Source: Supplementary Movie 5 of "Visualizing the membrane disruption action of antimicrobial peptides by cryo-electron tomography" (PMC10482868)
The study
The authors use cryo-electron tomography of E. coli minicells and high-speed atomic force microscopy (HS-AFM) of lipid bilayers to study how pepD2M, a designed 14-residue antimicrobial peptide, acts on bacterial membranes, and compare it with melittin, a peptide from bee venom.

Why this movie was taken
It follows one bilayer region over seconds with the peptide present. There are no cells: the sample is a bilayer of E. coli polar lipid extract on mica, in water at room temperature, with pepD2M added to 16 µg/mL. It is a single-panel HS-AFM (tapping mode) height image with no fluorescent marker; by the usual AFM convention, darker is lower and brighter is higher. One frame per second, 150 frames; the printed clock runs from 0 to 149 s. The supplement says the movie starts from 460 s, presumably counted from peptide injection, so the printed 0 s is not the moment of addition. The scan was 400 × 400 nm at 200 × 200 pixels, and the view shown appears slightly cropped. The images were background-flattened and corrected for XY drift. Scale bar 50 nm.

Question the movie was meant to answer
Does the bilayer surface change over time in the presence of pepD2M, and if so, where and how?

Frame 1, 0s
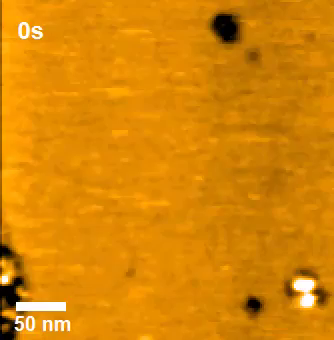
The system is a single supported membrane: a bilayer of E. coli polar lipids, mainly zwitterionic phosphatidylethanolamine with anionic phosphatidylglycerol and cardiolipin, resting on mica with pepD2M in the water above. In a living cell, such a bilayer holds ion gradients and keeps the contents in. Its lipids normally diffuse laterally, and the hydrophobic effect makes them close over gaps. Cationic amphipathic peptides are generally drawn to the anionic headgroups, insert among them and strain the packing. They may then thin the membrane, open pores or strip lipid away, and the movie tests whether, and where, that happens here.

About 460 s into the recording, presumably since peptide addition, most of the bilayer is still a continuous, nearly level sheet. It is interrupted by two discrete deep depressions, an upper one roughly 30 nm across and a lower one of 15-20 nm. Both reach the bottom of the displayed height range, so whether they pierce the bilayer cannot be read here; I call them holes for short. Three faint dimples, each about 10 nm across, are either slightly thinned or too narrowly open for the tip to reach the bottom: one beside the upper hole, one about 70 nm from it, and one alone in the open sheet. A larger ragged defect with tall lumps lies at the left margin. Near the smaller hole, two tall particles sit within a low rim, perhaps aggregated lipid and peptide. Without a pre-peptide image, any of these defects could have formed during bilayer preparation, so their growth or spread will be more telling than their presence.

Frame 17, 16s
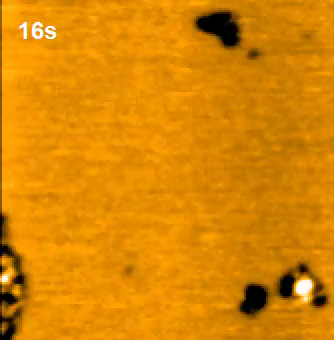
The bilayer is now losing area, and it does so at defects that already existed rather than across the intact sheet. The upper hole lengthens from roughly 30-35 to 50 nm, advancing mainly on one side while the opposite edge stays nearly fixed. The lower hole widens slowly, then nearly doubles in area to roughly 30 nm across between 13 and 16 s. Around the tall particles, the shallow rim deepens into separate pits, first on the side facing the lower hole, while the smaller particle shrinks away, perhaps by detaching or dissolving.

Lipids at a hole's edge are already strained and exposed, so pepD2M probably binds there, lowers the cost of the edge and helps remove lipid. Line tension alone would round and shrink holes; these lobed, growing outlines suggest it is weakened, although pinning to mica or tip forces could contribute. The dimple beside the upper hole deepens modestly, but none of the three opens, so not every weak spot gives way at once.

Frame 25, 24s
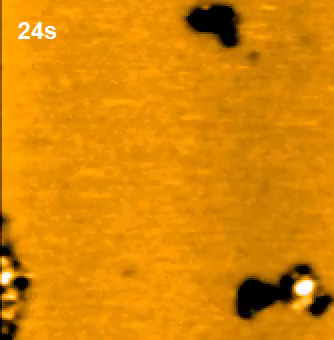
The membrane now loses the strip of bilayer separating two of its defects, so they merge. The lower hole grows by about a third between 16 and 20 s. Its tapered front then crosses the roughly 10 nm bridge to the pit beside the tall particle: the bridge is already lowered at 21 s, nearly gone by 23 s, and by 24 s the two form one opening with a narrower waist. The bridge had an exposed edge on each side, so pepD2M could probably load and destabilise it from both. Once the strip fails, fusion also removes edge length, which favours merging even without further peptide action.

The pits around the particle enlarge too, while the particle stays put, consistent with it marking a weak or pinned site. The upper hole advances outward on its far side, mostly after 20 s, as its lobe nearest the faint dimple holds still. That uneven retreat fits local edge loss better than uniform tension. The dimples and open sheet remain essentially unchanged, so no new hole has nucleated.

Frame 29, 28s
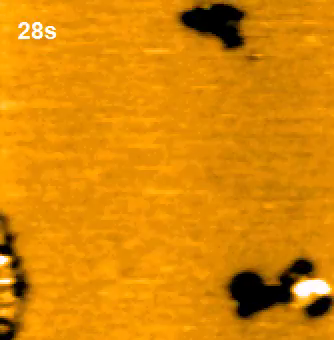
The bilayer keeps losing edge lipid while tall material builds up, both at the merged defect and over one of the faint dimples. The particle in the merged defect thickens along its lower flank at 25 s, then between 26 and 27 s abruptly spreads outward, nearly doubling its width from about 21 to 38 nm, and keeps that form at 28 s. Lipid stripped from the edges may be collecting with pepD2M into an aggregate. Capture of material from solution, or tip-driven rearrangement of a loose deposit, could look similar, and height alone cannot show its composition.

A compact tall particle also appears at 26-27 s exactly where the dimple about 70 nm from the upper hole had been, and drops to a low bump at 28 s. Peptide-lipid material probably docks at, or is squeezed out of, this weak spot, since the rest of the open sheet gains nothing similar.

The edge of the merged defect facing away from the aggregate retreats by nearly 10 nm into a rounded lobe, while the waist remains, so line tension has not smoothed the whole outline. The upper hole first advances on its far side, mainly by 26 s, then on the side facing its neighbouring dimple at 27-28 s. That dimple has not opened.

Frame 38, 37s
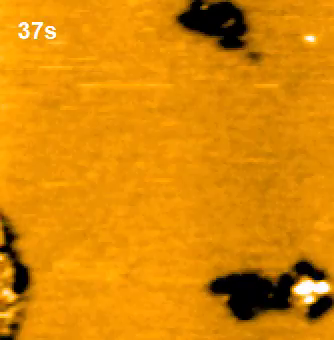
The bilayer keeps retreating from its existing edges, and the retreat is strongly directional. From 30 s the merged defect pushes a lobe into intact sheet on the side away from the aggregate. This lobe sharpens and lengthens into a finger nearly 20 nm beyond the old edge by 37 s. Line tension would normally retract such a protrusion, so its growth supports edges stabilised, probably by bound pepD2M, though tip forces remain possible. The waist also widens, and a pit extends further around the aggregate.

The upper hole loses the tongue of membrane indenting its side. Between 34 and 36 s the retreating edge cuts around it, leaving an islet, perhaps bilayer pinned to mica. The neighbouring dimple deepens to its strongest contrast so far but has not opened or joined the hole.

The aggregate rearranges into lumps without clear net growth, so steady accumulation of stripped lipid is not supported here. The particle over the other dimple, about 70 nm from the upper hole, switches repeatedly between a low bump and a tall compact form, tall at 33 s and again from 36 s. Its fixed position suggests that the weak spot anchors peptide-lipid material whose amount or firmness fluctuates, rather than a chance deposit on sound membrane.

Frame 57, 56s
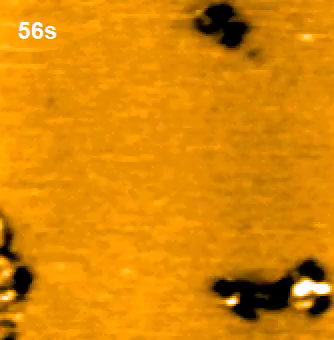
The bilayer has switched from losing edge to recovering it, so the damage so far is at least partly reversible. Both main holes stop expanding at about 40 s and the left-margin defect at about 45 s. They shrink only slightly until 51-55 s, although the pit beside the aggregate still extends until about 48 s. The merged defect's upper margin then moves inward, bordered by a blurred zone of intermediate height. The upper hole's pointed end withdraws by roughly 15 nm, mostly after 50 s, and membrane or an islet nearly divides it into two lobes. Mobile lipid is probably flowing back under line tension; the intermediate zone could be thinned, peptide-rich bilayer or an edge fluctuating faster than the scan. Altered tip tracking could exaggerate the closure.

A new tall deposit grows in the notch of the merged defect from about 50 s, perhaps peptide-lipid material, while lumps around the older aggregate rearrange. The particle over the dimple about 70 nm from the upper hole sinks at 40-42 s but rises again at 44 s and persists with flicker. From 46 s the lone dimple in the open sheet likewise becomes a raised spot, peaking near 51 s. Two separate dimples thus turn into protrusions, so docking at weak spots is a recurring behaviour here. The dimple beside the upper hole has not opened.

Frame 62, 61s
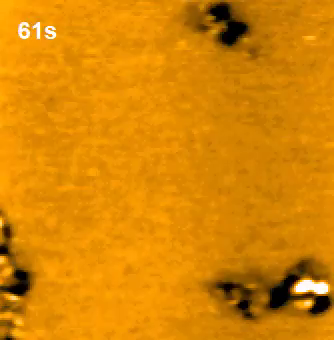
The bilayer now reseals much of the merged defect, so recovery has overtaken edge loss. Material near membrane height appears inside the opening by 58 s, joins the sheet by 59 s and forms a bridge roughly 20 nm wide that separates the two parts again. The side away from the large aggregate then breaks into small pits by 61 s, while the pit above the aggregate becomes shallower. Because an islet precedes the bridge, closure is not simply a smooth inward retreat of the rim; lipid or peptide-lipid patches on the mica probably join lipid flowing from the sheet. In another recording from this study with pepD2M, islets of membrane height likewise appear inside a wide gap and grow until they merge, which supports that route.

The notch deposit stays tall to 60 s and is missing or flattened in the 61 s scan, but the bridge formed before that. The upper hole's outer lobe also fills to a slightly lowered surface, possibly thinned or peptide-rich bilayer. Nearby pits still read deep, so a blunted tip alone is an unlikely explanation.

The raised spot over the lone dimple in the open sheet is lost by 60 s, leaving a faint depression again, so that docking was temporary. The particle over the dimple about 70 nm from the upper hole remains, as does the large aggregate.

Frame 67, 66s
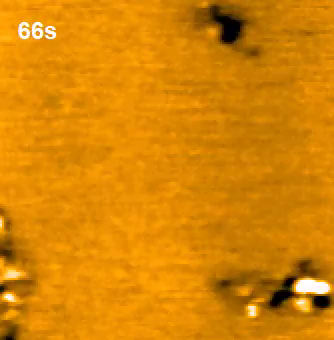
The bilayer keeps resealing, now at all three defects, each of which passes its half-way point between about 58 and 62 s. The recovery therefore probably reflects shared conditions, such as lipid supply or membrane tension, rather than one local event. On the far side of the bridge, the remaining pits shallow step by step until only a faint depression is left. The filled surface still sits slightly low, consistent with thinned or peptide-rich bilayer. The pits around the large aggregate narrow but stay deep, perhaps because that deposit obstructs closure.

The notch deposit, missing from the single 61 s scan, reads tall at the same spot from 62 to 65 s, so it had not truly left. By 66 s it is replaced by a lower lump and a tall particle about 20 nm away, where the last pit had been. It may have hopped or been pushed by the tip, or a second may have landed.

The upper hole's lobes rejoin by 62 s, so that division was unstable, yet the hole then shrinks as its outer lobe narrows. The left-margin pit also fills, largely by 65 s, amid raised lumps. The particle over the dimple about 70 nm from the upper hole is last seen at 63 s, and a shallow depression is back there from 64 s. The material was therefore loosely held and neither healed nor opened the weak spot.

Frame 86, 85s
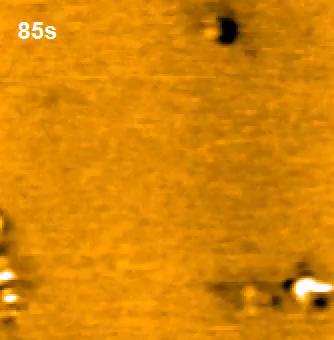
The bilayer keeps resealing, but recovery slows and leaves a few compact residual holes. The upper hole loses its outer arm by about 69 s and then holds at roughly 25 by 35 nm, with a smoother D-shaped outline. Line tension now appears to shape its edge, which weakens the case for lasting edge stabilisation by pepD2M. Its flatter side borders a low raised patch that stays put, perhaps pinned lipid or peptide-lipid material that resists closure. The edges of the holes read less steep than in the first 50 s, so the rims may be thinned or fluctuating, or the tip may have become blunter; blunting could not fill an opening that was over 100 nm long.

Beside the large aggregate, the elongated pit narrows, becomes two small pits by about 76-79 s, and the one farther from the aggregate shallows by 85 s. The pit beneath the aggregate persists, consistent with obstruction there. The tall particle in the healed patch enlarges at 72 s and is gone by 79 s without reopening the membrane, so it was probably loosely bound. That patch still sits low, so its repair is incomplete or its composition altered.

The open sheet gains no deep hole, but it now carries a new faint dimple, roughly 10-15 nm across and more than 100 nm from any hole. It has deepened gradually since about 40-50 s and is clear from 68 s. Local thinning is thus not confined to existing edges, although its cause is not shown.

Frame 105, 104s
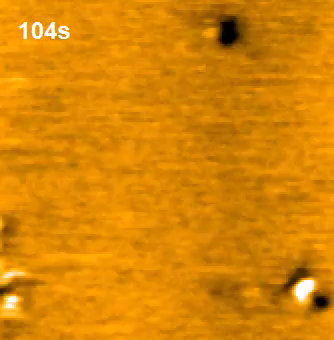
The bilayer is now close to a standstill: small exchanges of lipid continue at the remaining edges, but there is little further net closure. The upper hole bulges away from its raised patch at 91–94 s, then withdraws to roughly its earlier size by 101 s. Its edge is therefore still mobile, with loss and refilling nearly balanced. Bound pepD2M, pinning to mica or limited lipid supply could each hold it open.

Beside the large aggregate, resealing briefly reverses. By 88 s the small pits rejoin into a curved groove, whose outer end then closes off and fills gradually, while the part hugging the aggregate stays open. The aggregate loses its roughly 20 nm side arm between 88 and 91 s, yet the deep pit beneath persists, so the arm alone was not keeping it open. Detachment, spreading or tip displacement could explain that loss. The lump in the healed patch flattens by 104 s without reopening it, and no new hole appears.

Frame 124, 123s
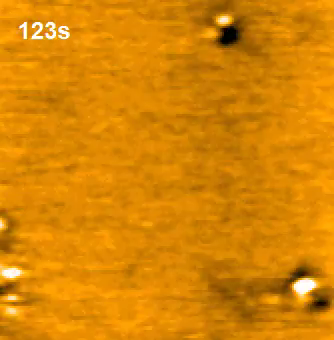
The bilayer is still near standstill overall, but the edges of its remaining holes keep changing as tall material comes and goes there. At 108 s a tall mass roughly 30 nm wide lies across the upper hole's rim; by 109 s only a thin strip of it is scanned, and by 110 s it is gone with the hole unchanged. Such a brief stay suggests loose peptide-lipid material landing and leaving, or being swept off by the tip. A lasting deposit follows. Low lumps lie on the rim at 117 s, and by 119 s a compact particle sits over one end, where it remains at 123 s. The opening left is roughly 25 nm across and about a quarter smaller in area than at 114 s. Material therefore probably docks at this exposed edge repeatedly, from solution or along the membrane. The shortening may be capping rather than true resealing, since the particle hides what lies beneath.

Beside the large aggregate, the persistent deep pit stretches sideways from about 114 s, then shallows by 123 s as the aggregate changes shape; lipid or aggregate material could be filling it. The groove on the other side stays open. The healed patch remains slightly low, and its lump is compact again at 110 s before lowering, so its earlier flattening was temporary. The open sheet gains no deep hole, and its faint dimples persist.

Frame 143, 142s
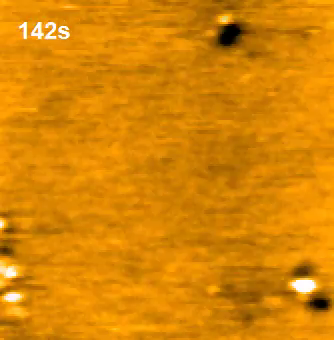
The bilayer's upper hole is plugged and then reopens, so its apparent closure is temporary. At 126 s a second lump sits on the rim opposite the first particle. By 129 s the lumps flank a much narrowed opening, and by 132 s they have flattened, leaving only a shallow, uneven depression. The depression splits into small pits at 133 s, and a deep hole is back at 134 s. It is about 25 nm across by 136 s and stays to 142 s, with a lower lump still on its original rim. Peptide-lipid material probably spread into the gap without forming stable bilayer, then detached or was drawn back to the rim. Briefly re-formed lipid that ruptured again, or tip displacement of a loose plug, is also possible. The pit below the large aggregate still reads deep at 132 s, so a blunted tip alone is unlikely.

That pit deepens again after its earlier shallowing, while the groove on the aggregate's other side becomes shallower. Exchange therefore continues without general resealing. The open sheet gains no deep hole, but its older dimples, including the one beside the upper hole, read deeper than at 85-105 s without opening. These weak spots therefore persist and fluctuate rather than heal.

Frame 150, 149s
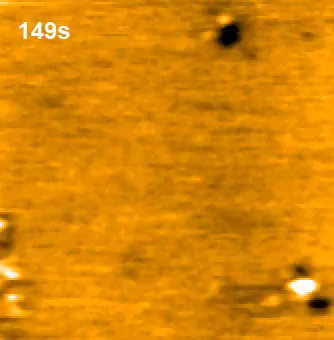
The bilayer ends the movie with its residual holes held open, neither growing nor resealing over these last seconds. The upper hole stays deep and roughly 25-30 nm across. Its original rim lump remains, while a second lump on the adjacent side sharpens at intervals without covering the gap, consistent with loosely held peptide-lipid material. Beside the large aggregate, the pit below stays deep and the smaller opening above persists, so the edges there are probably pinned or still carrying peptide. Lumps in the healed patch shift or change height, but the patch remains slightly low and does not reopen. All four faint dimples, including the one that formed in open sheet during the movie, are still present and unopened.

Across the movie, the membrane first loses area at existing defects, then recovers much of it. The open sheet gains one lasting faint dimple but no lasting deep hole, and two of the original dimples spent part of the time under a tall particle before reappearing. This favours edge-focused, partly reversible damage with occasional local thinning over uniform dissolution. The movie cannot show peptide bound to the sheet or pores too small for the tip, and without a peptide-free comparison it cannot assign all this edge motion to pepD2M.

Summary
The system is a supported bilayer of E. coli polar lipids with pepD2M in the water above. Its lipids move laterally, and line tension tends to close holes. Amphipathic cationic peptides are known to bind anionic headgroups and can stabilise exposed edges. At 0 s the sheet already had two deep holes, three faint dimples, tall particles and a ragged defect at the left margin. Until about 40 s it lost area mainly at these sites: the upper hole became lobed, and by 24 s the lower hole had merged with the pits beside the particles, then extended a finger by 37 s. Growth stopped at about 40-45 s, and refilling became clear from 51-55 s. A bridge divided the merged defect by 59 s, and much of it and of the left-margin defect filled by 66 s. Two dimples were covered by tall particles for a time (26-63 s and 46-59 s) and then reappeared, and one new faint dimple formed in open sheet. From about 85 s, small exchanges continued around residual holes. The upper hole was temporarily plugged near 132 s, reopened by 134 s and remained at 149 s, near its original place and size.

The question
Partly answered. The bilayer surface clearly changes, and mostly at existing defects: compare 0 s with 42 s for edge loss, and 42 s with 61 and 104 s for refilling. The change is retreat, merging and partial resealing, with tall material docking at edges and dimples. The open sheet gains no lasting deep hole through 149 s, but it does gain a shallow dimple: compare 0-25 s with 68-80 s. In another of the study's pepD2M recordings at the same dose, dimples appear in an initially featureless sheet, so a pre-existing defect is not required. The movie does not establish that pepD2M causes all of this, because it has no peptide-free or pre-peptide record, and the tip itself may move edges or deposits. The holes reach the bottom of the displayed range, so their true depth cannot be read. Height alone cannot identify peptide, or exclude thinning of the whole sheet or pores too narrow for the tip.

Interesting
First, three defects up to roughly 300 nm apart stopped growing within about 10 s of each other and were half refilled within about 5 s of each other, at 58-62 s. This could reflect shared membrane tension, lipid supply or peptide availability. Another antimicrobial peptide, CM15, also makes defects in E. coli polar lipid bilayers that partly reseal (PMC10672887). The timing is clear, the cause uncertain, and hole edges also read less steep afterwards, so a tip change may add to the effect. Wider scans, varied peptide doses and peptide washout would test it.

Second, two dimples became tall protrusions and then dimples again at the same spots, and the upper hole was plugged and reopened. Weak spots may capture peptide-lipid material that never seals them. The alternation is clear, the composition unknown; labelled peptide and varied tip force could test it.

Third, the refilled lower patch stayed slightly low, suggesting thinned or peptide-rich bilayer. I am fairly confident of the height difference, given flattening and scan noise, but not of composition. Calibrated height profiles, force spectroscopy and correlated fluorescence of labelled peptide and lipid would test it.

